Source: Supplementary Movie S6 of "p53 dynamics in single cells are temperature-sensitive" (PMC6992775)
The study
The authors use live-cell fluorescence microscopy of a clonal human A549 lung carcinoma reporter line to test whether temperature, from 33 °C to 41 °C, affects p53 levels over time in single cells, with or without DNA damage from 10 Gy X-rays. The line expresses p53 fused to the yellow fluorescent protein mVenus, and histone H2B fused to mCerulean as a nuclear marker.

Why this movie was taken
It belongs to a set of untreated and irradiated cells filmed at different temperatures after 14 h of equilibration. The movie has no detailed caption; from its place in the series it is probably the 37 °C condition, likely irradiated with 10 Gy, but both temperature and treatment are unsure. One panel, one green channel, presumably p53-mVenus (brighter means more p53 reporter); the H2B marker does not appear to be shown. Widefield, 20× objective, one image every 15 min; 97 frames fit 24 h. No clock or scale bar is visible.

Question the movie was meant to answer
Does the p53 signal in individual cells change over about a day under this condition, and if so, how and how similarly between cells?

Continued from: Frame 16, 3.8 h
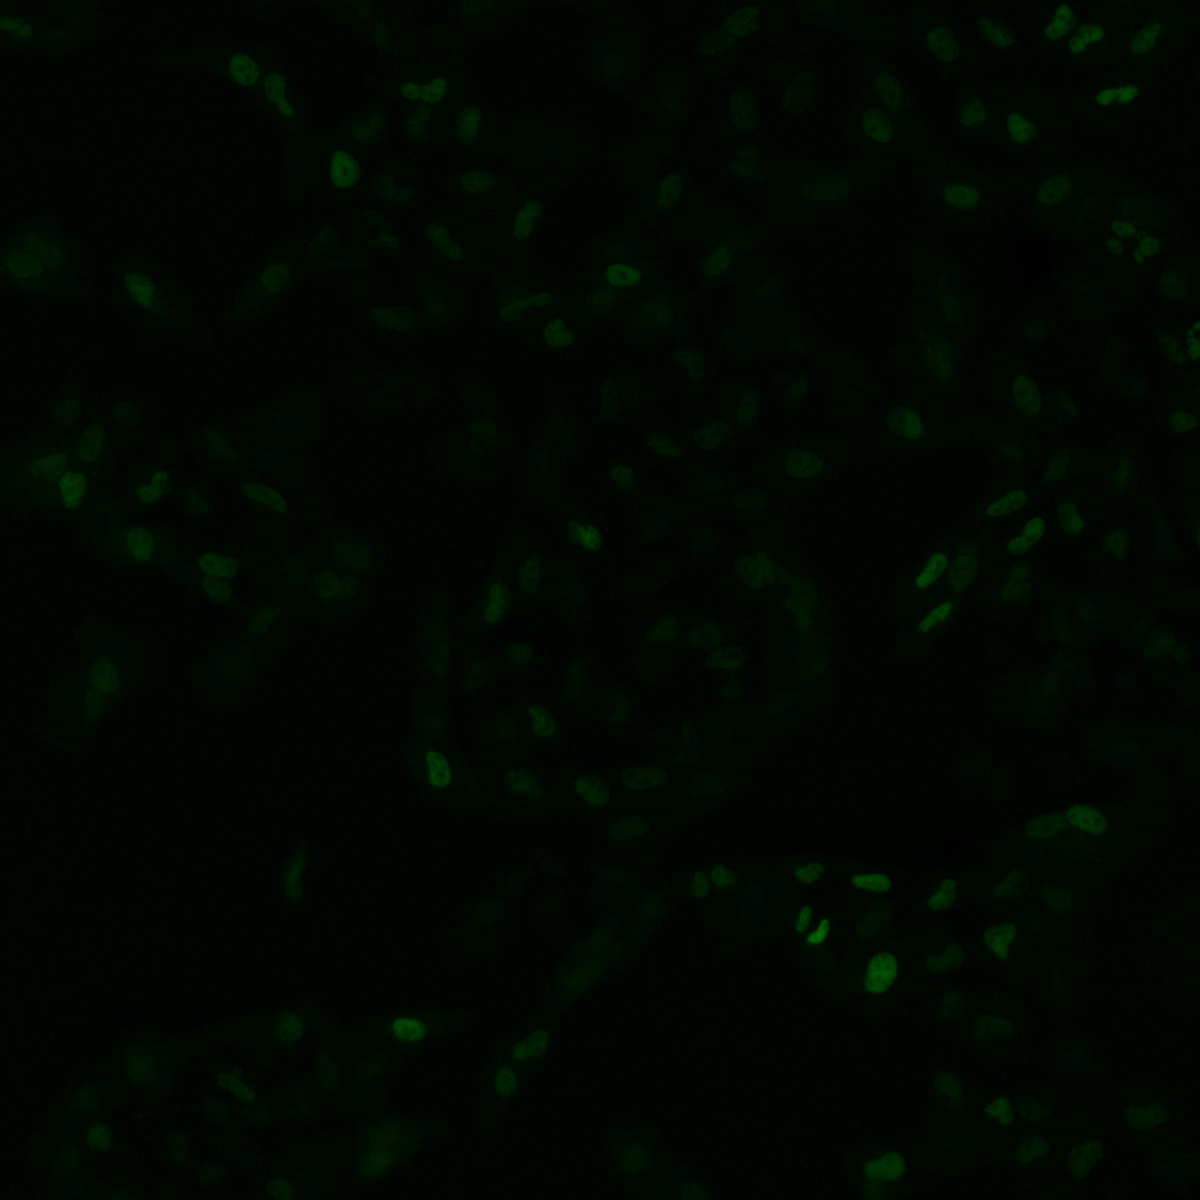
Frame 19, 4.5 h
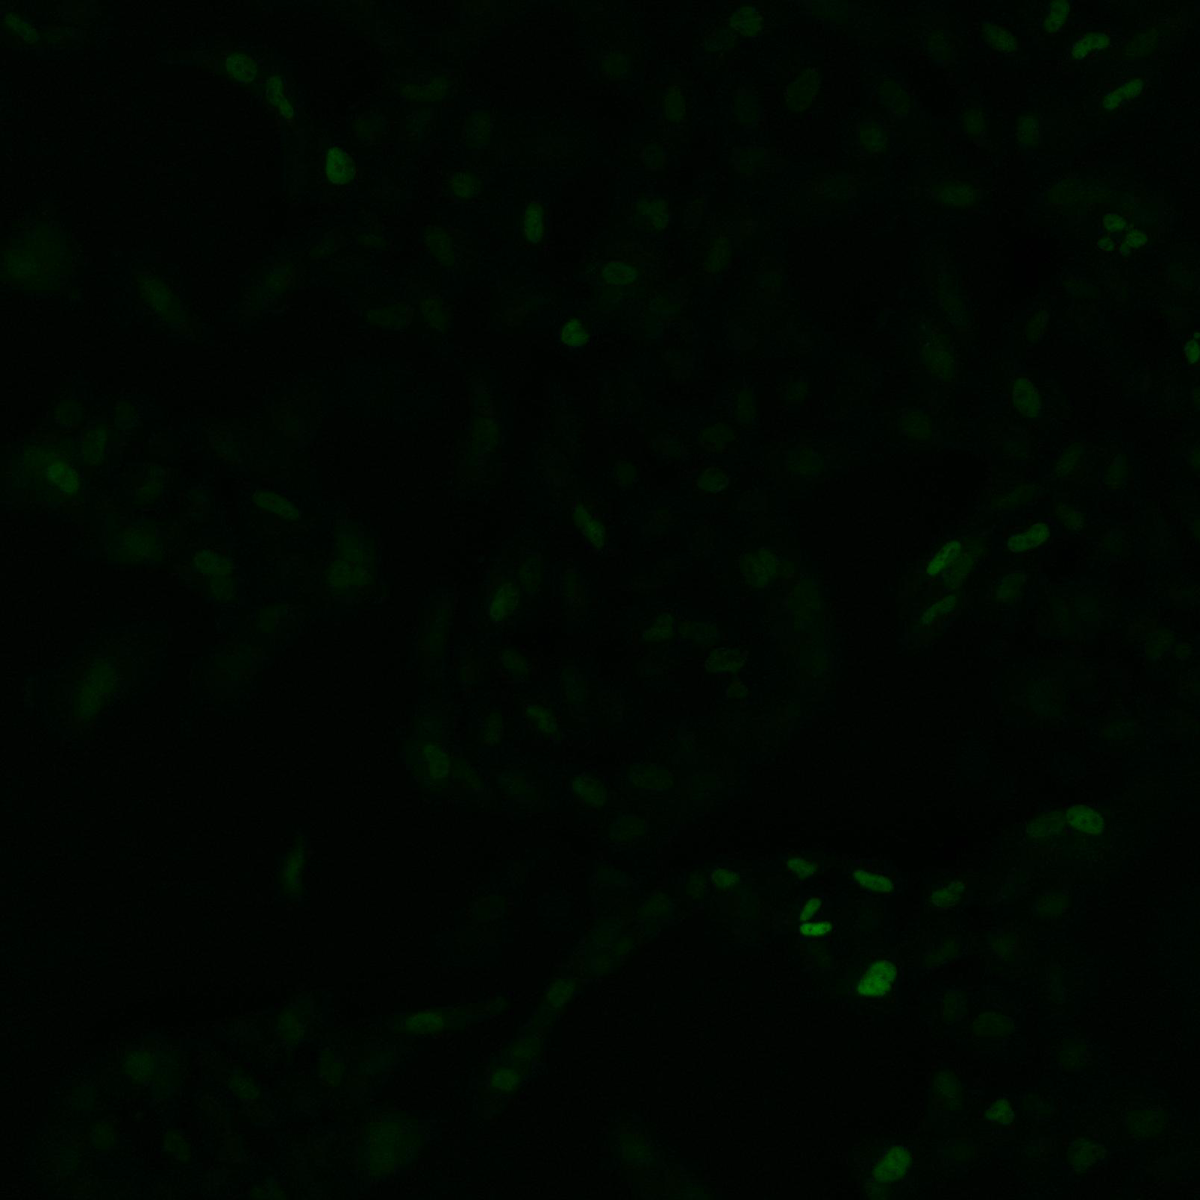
Degradation is now drawing p53 down even in cells that kept it high past the common peak, which supports delayed rather than absent shut-off. More than half of the followed nuclei lose p53-mVenus between 3.8 and 4.5 h, against about one in nine that gains. The cell at the lower colony's tip and the one at the lower left edge of the central colony lose at least half within about 45 minutes, a pace compatible with MDM2-driven turnover once synthesis is outpaced. The tip cell also lengthens its process, so nuclear flattening may add to its dimming. Several upper-right nuclei fade too.

The large oval nucleus reaches its own peak only at about 4.2 h, some 1.5 h after most cells, and the brighter of the small adjacent pair is still climbing, probably reflecting stronger damage signalling or weaker feedback. In the upper right, a cluster of p53-containing bodies moves together and keeps its arrangement, perhaps one cell with a fragmented nucleus after faulty mitosis. No clear second rise is visible, so repeated pulsing remains untested.

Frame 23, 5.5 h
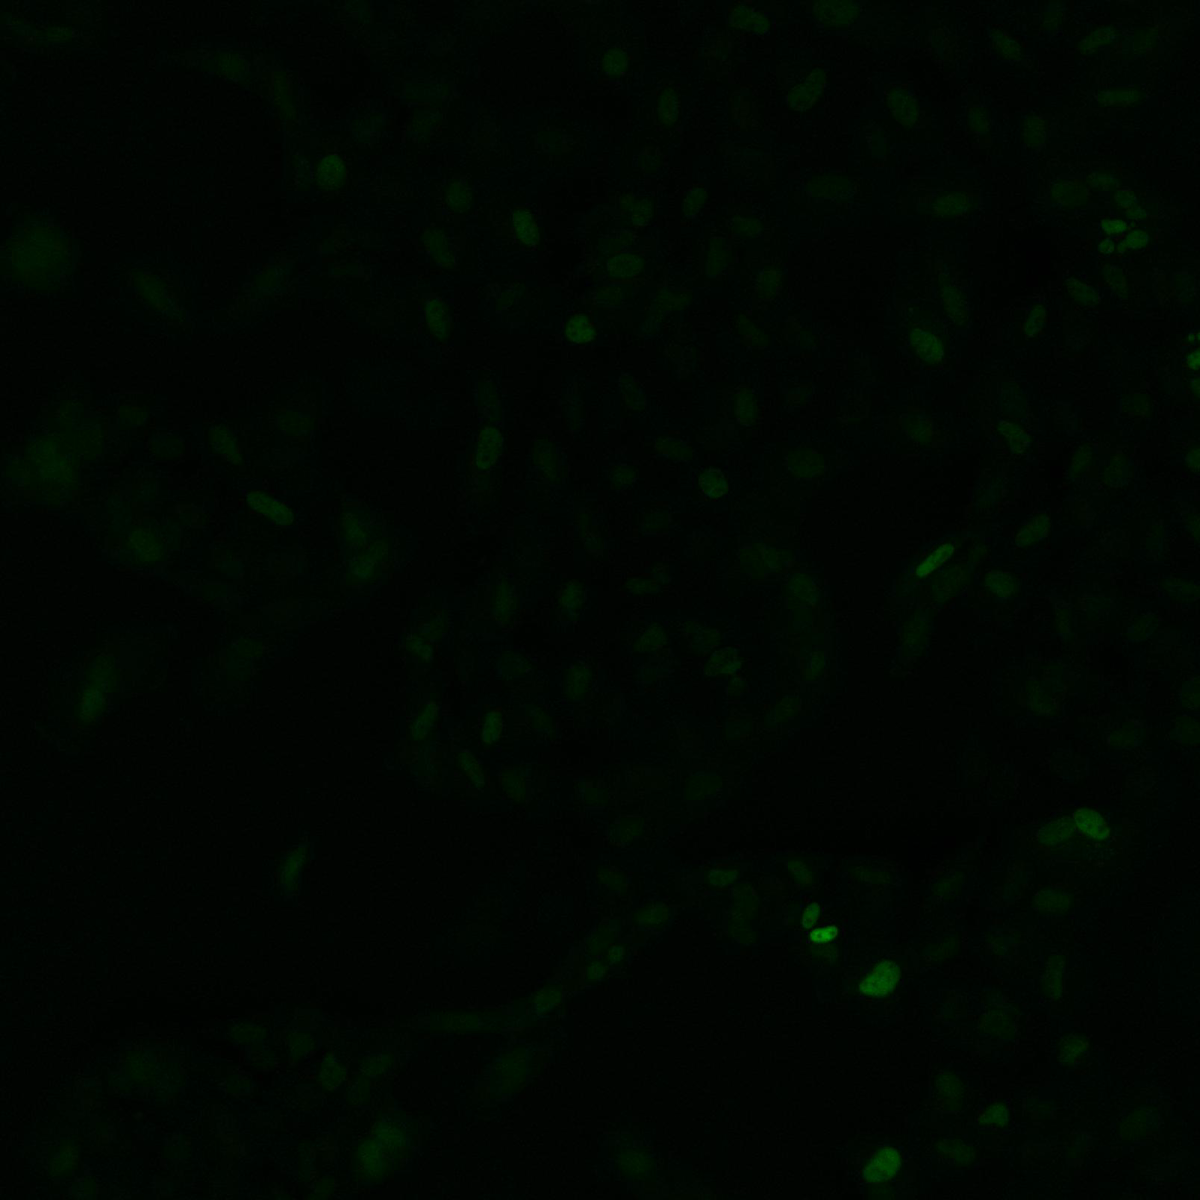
Many cells begin to regain p53 together, so the population has passed a shared low near 5.0 h, about 2.5 h after its peak. From about 5.0 h nuclei gain p53-mVenus in the upper, central and left colonies, including large ovals near the top; total light from these colonies rises too, so sharper focus is not the main cause. If breaks persist, ATM could reactivate once MDM2 and the phosphatase Wip1 decay, starting a second pulse; another hour or two must confirm a sustained rise.

The lower right colony is the main exception, still completing its delayed shut-off: an elongated gap-lining nucleus bright at 4.5 h fades stepwise to a small fraction, and the large oval starts to fall after about 5 h. The brighter of the small pair keeps climbing through the common low, so neither bleaching nor a common field effect sets its level; sustained signalling or weaker feedback is more likely. The fragmented upper-right nucleus nearly doubles its signal.

The dimmed tip cell now appears to bridge the gap to the neighbouring strand, so migration continues.

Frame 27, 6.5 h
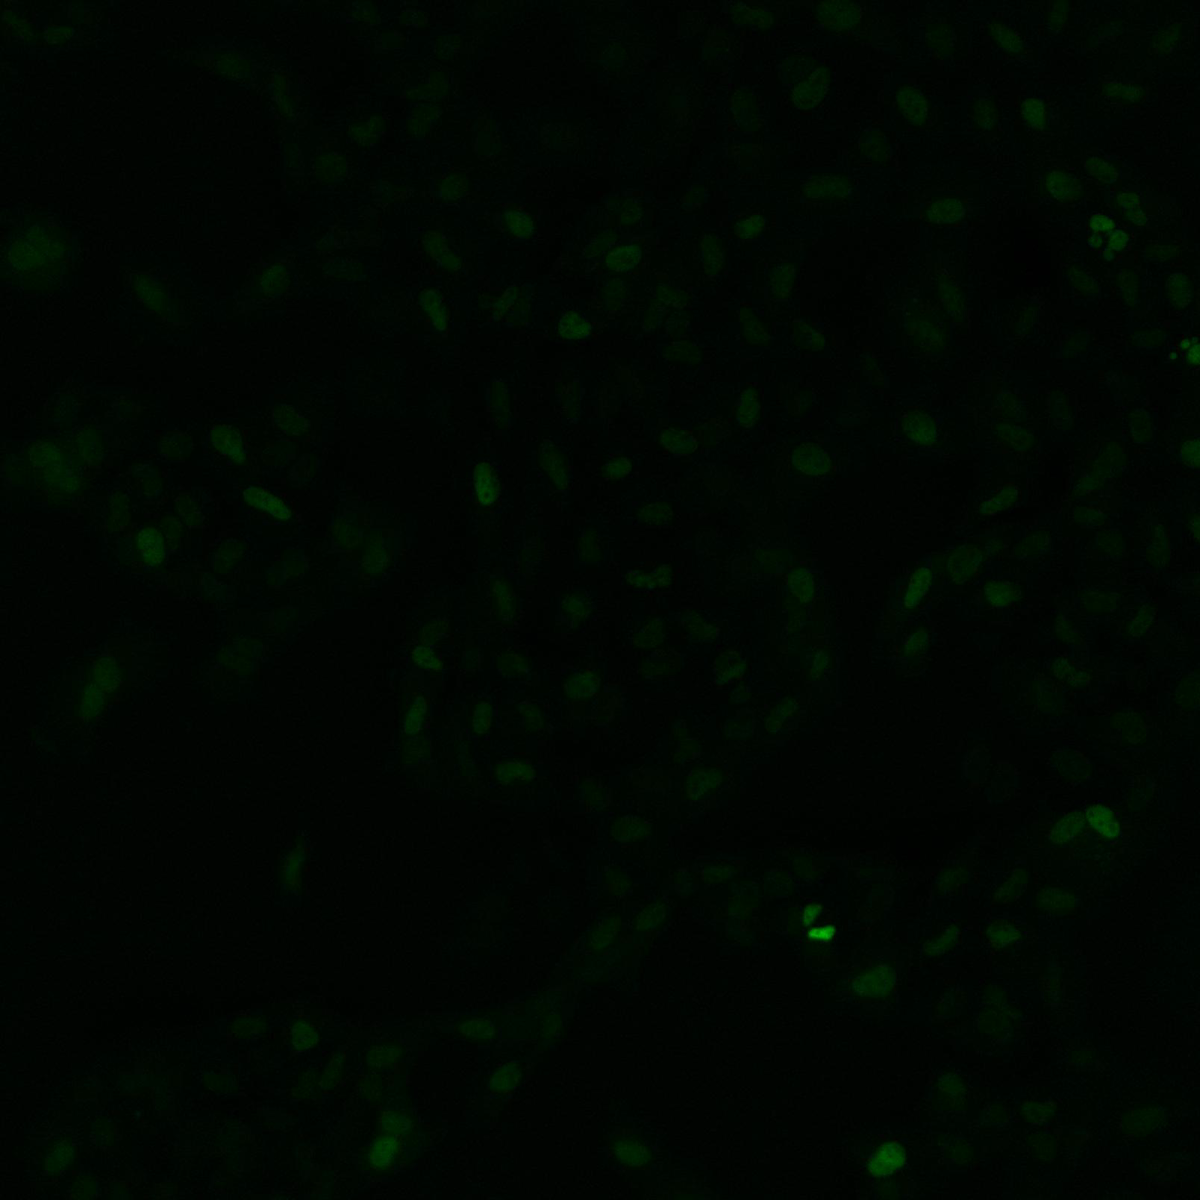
Most cells are rebuilding p53, which makes this a second pulse shared across the population, as MDM2 and Wip1 levels probably fall while some damage signalling persists. Between 5.5 and 6.5 h about half of the followed nuclei gain more than a fifth in p53-mVenus and only one in six loses. The rise is clearest in the left colony, where two thirds of nuclei gain and the total light rises as well, so it reflects more p53 and not just sharper focus. The central and upper colonies and the cells beside the right-hand gap rise with them.

The synchrony is incomplete. In the lower right colony, whose first pulse ended late, gains and losses balance. The large oval beside the gap, long resistant, now loses p53 steadily while keeping a visible outline, so its shut-off was delayed rather than absent. The brighter of the adjacent small pair still climbs, now several-fold above its early level. Regaining cells must peak and fall again before repeated pulsing is established.

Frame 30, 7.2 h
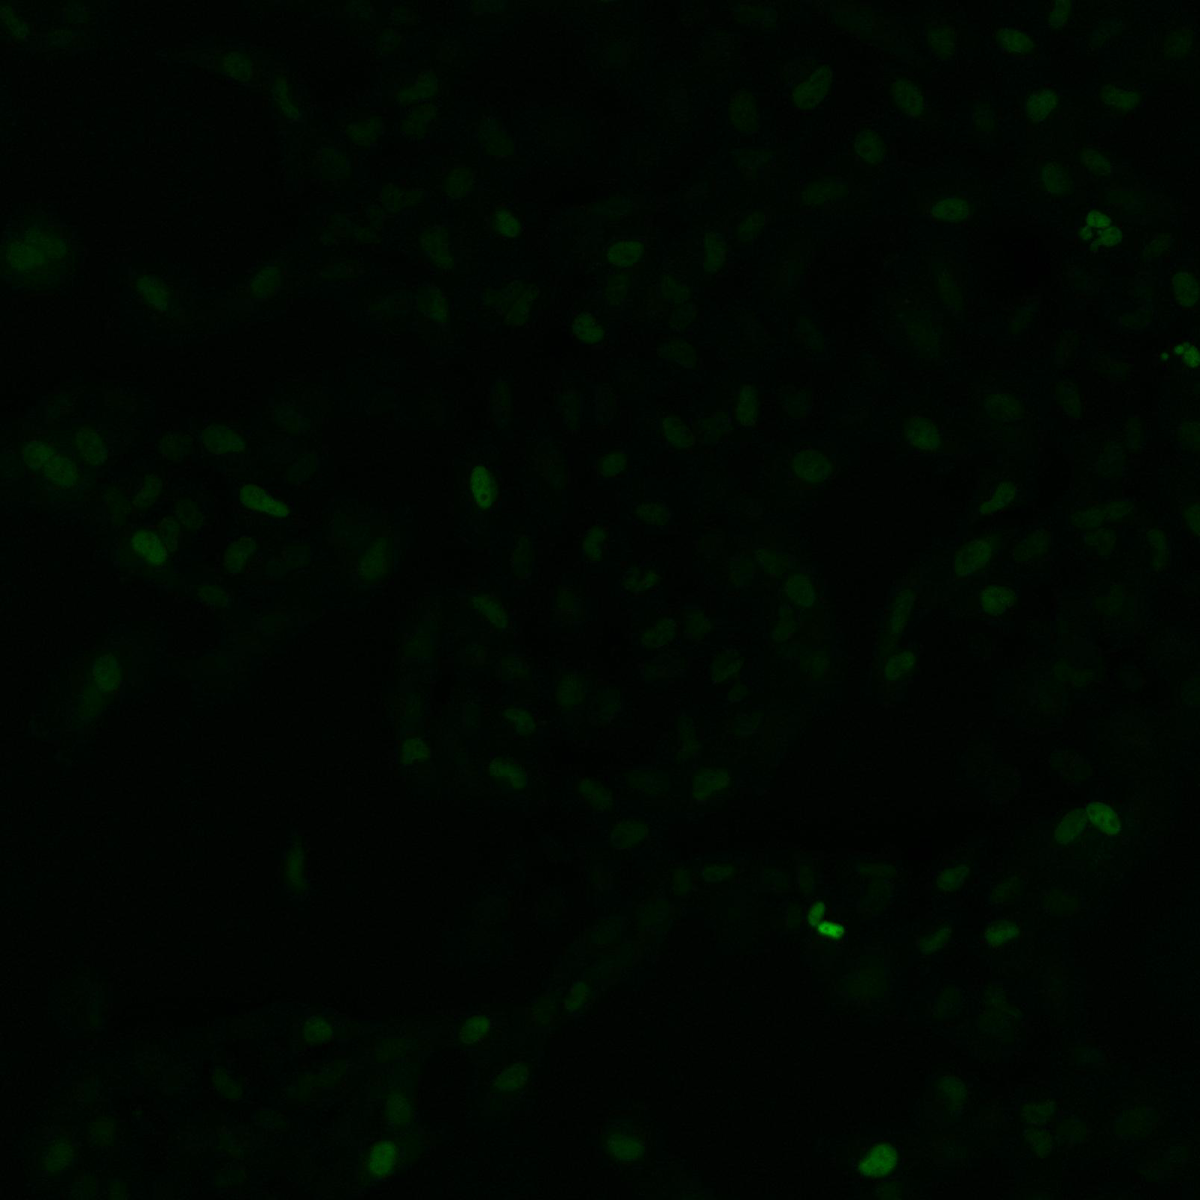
The second p53 pulse is at its crest, so gains and losses now balance: about a quarter of nuclei still gain p53-mVenus between 6.5 and 7.2 h, a quarter lose it, and the rest hold. The population crest near 6.8 to 7.0 h follows the first by about 4.2 h and is lower, as expected when each feedback loop runs to its own timing and the peaks begin to spread, or when damage signalling weakens.

Late cells show the other phase. The large oval beside the gap completes its shut-off, its p53-mVenus falling to about a sixth of its 4.2 h peak by 7.2 h; its outline also blurs, so defocus may contribute, but nearby nuclei stay distinct. The upper of two gap-lining cells right of the central colony dims as its nucleus elongates, while the one below holds or slightly gains. Within the central colony, several nuclei at the left edge and one at the lower right edge fade within about 30 to 45 minutes, probably leaving a brief second rise.

The brighter of the small pair still gains slowly, probably through sustained signalling or weak feedback, or because its compact nucleus concentrates the reporter. It has not pulsed.

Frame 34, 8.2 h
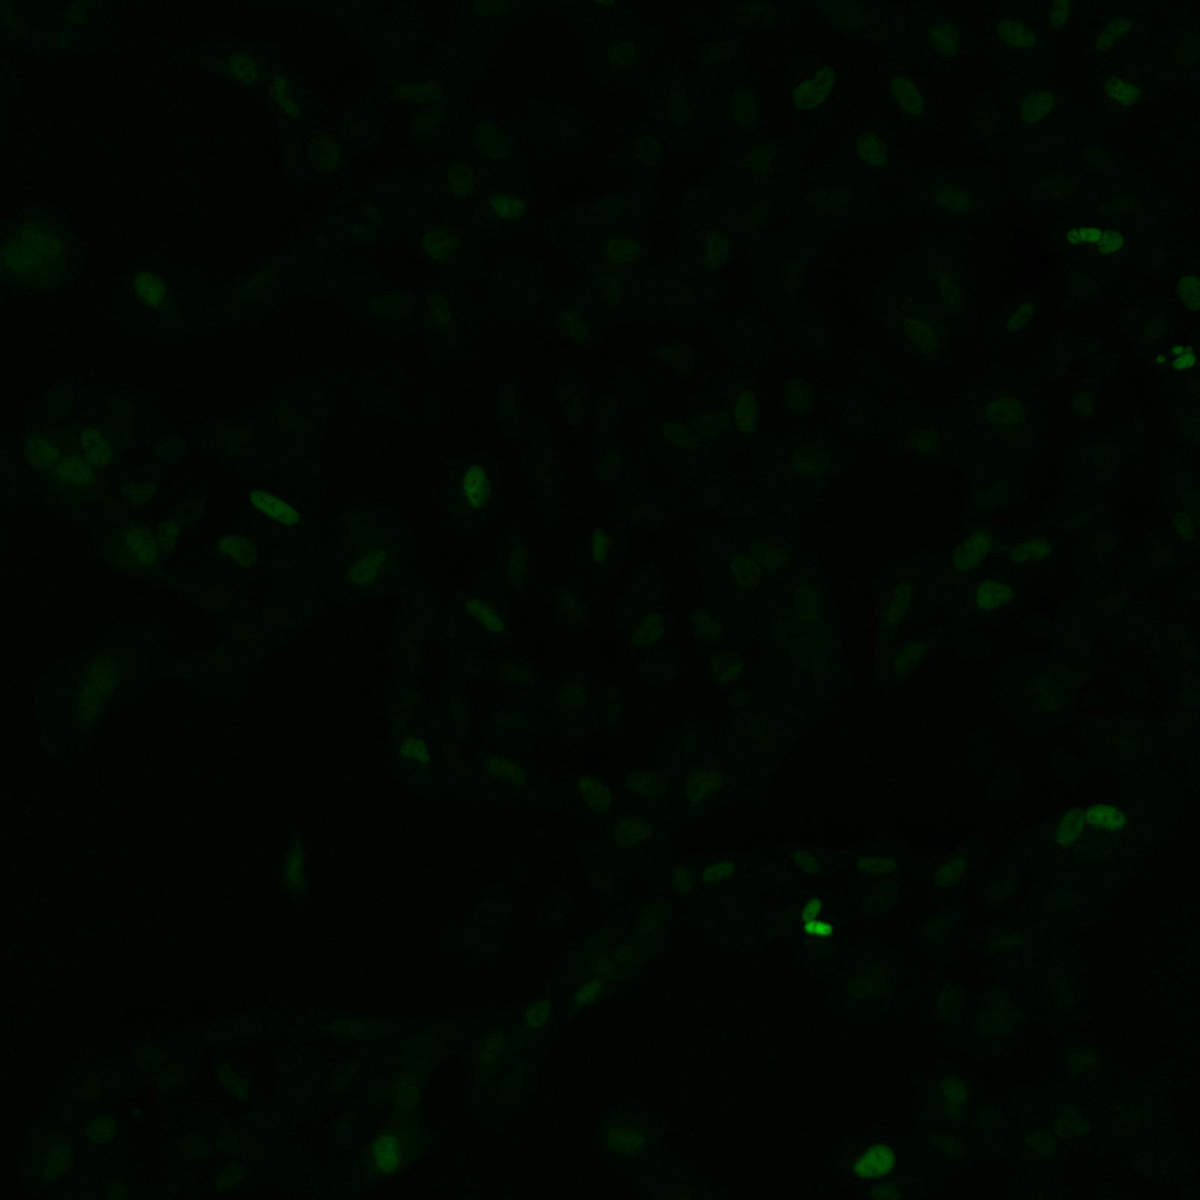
Degradation again overtakes p53 synthesis in many cells, so repeated pulsing is now shown. About 40% of followed nuclei lose p53-mVenus between 7.2 and 8.2 h and fewer than one in five gains; nuclei on the right edge of the central colony fade stepwise, as do ovals in the upper colony. Among nuclei followed from the start, close to two thirds have a distinct second peak, typically near 7 h, and many hardly move, so these are the same cells rising and falling twice. The spacing of about 4.2 h is somewhat shorter than the 5 h period reported for strongly damaged reporter cells (PMC5394551).

Other cells run on different clocks. The lower gap-lining cell that held its p53 at 7.2 h now dims as its nucleus elongates, while a rounded nucleus nearby stays bright. In the lower right colony gains and losses still balance.

No cell has rounded up and divided since the first half hour, which fits a p53-supported checkpoint arrest.

The fragmented upper-right nucleus rearranges into a row by about 7.8 h, suggesting that its cell is stretching; p53 persists there and in the small pair.

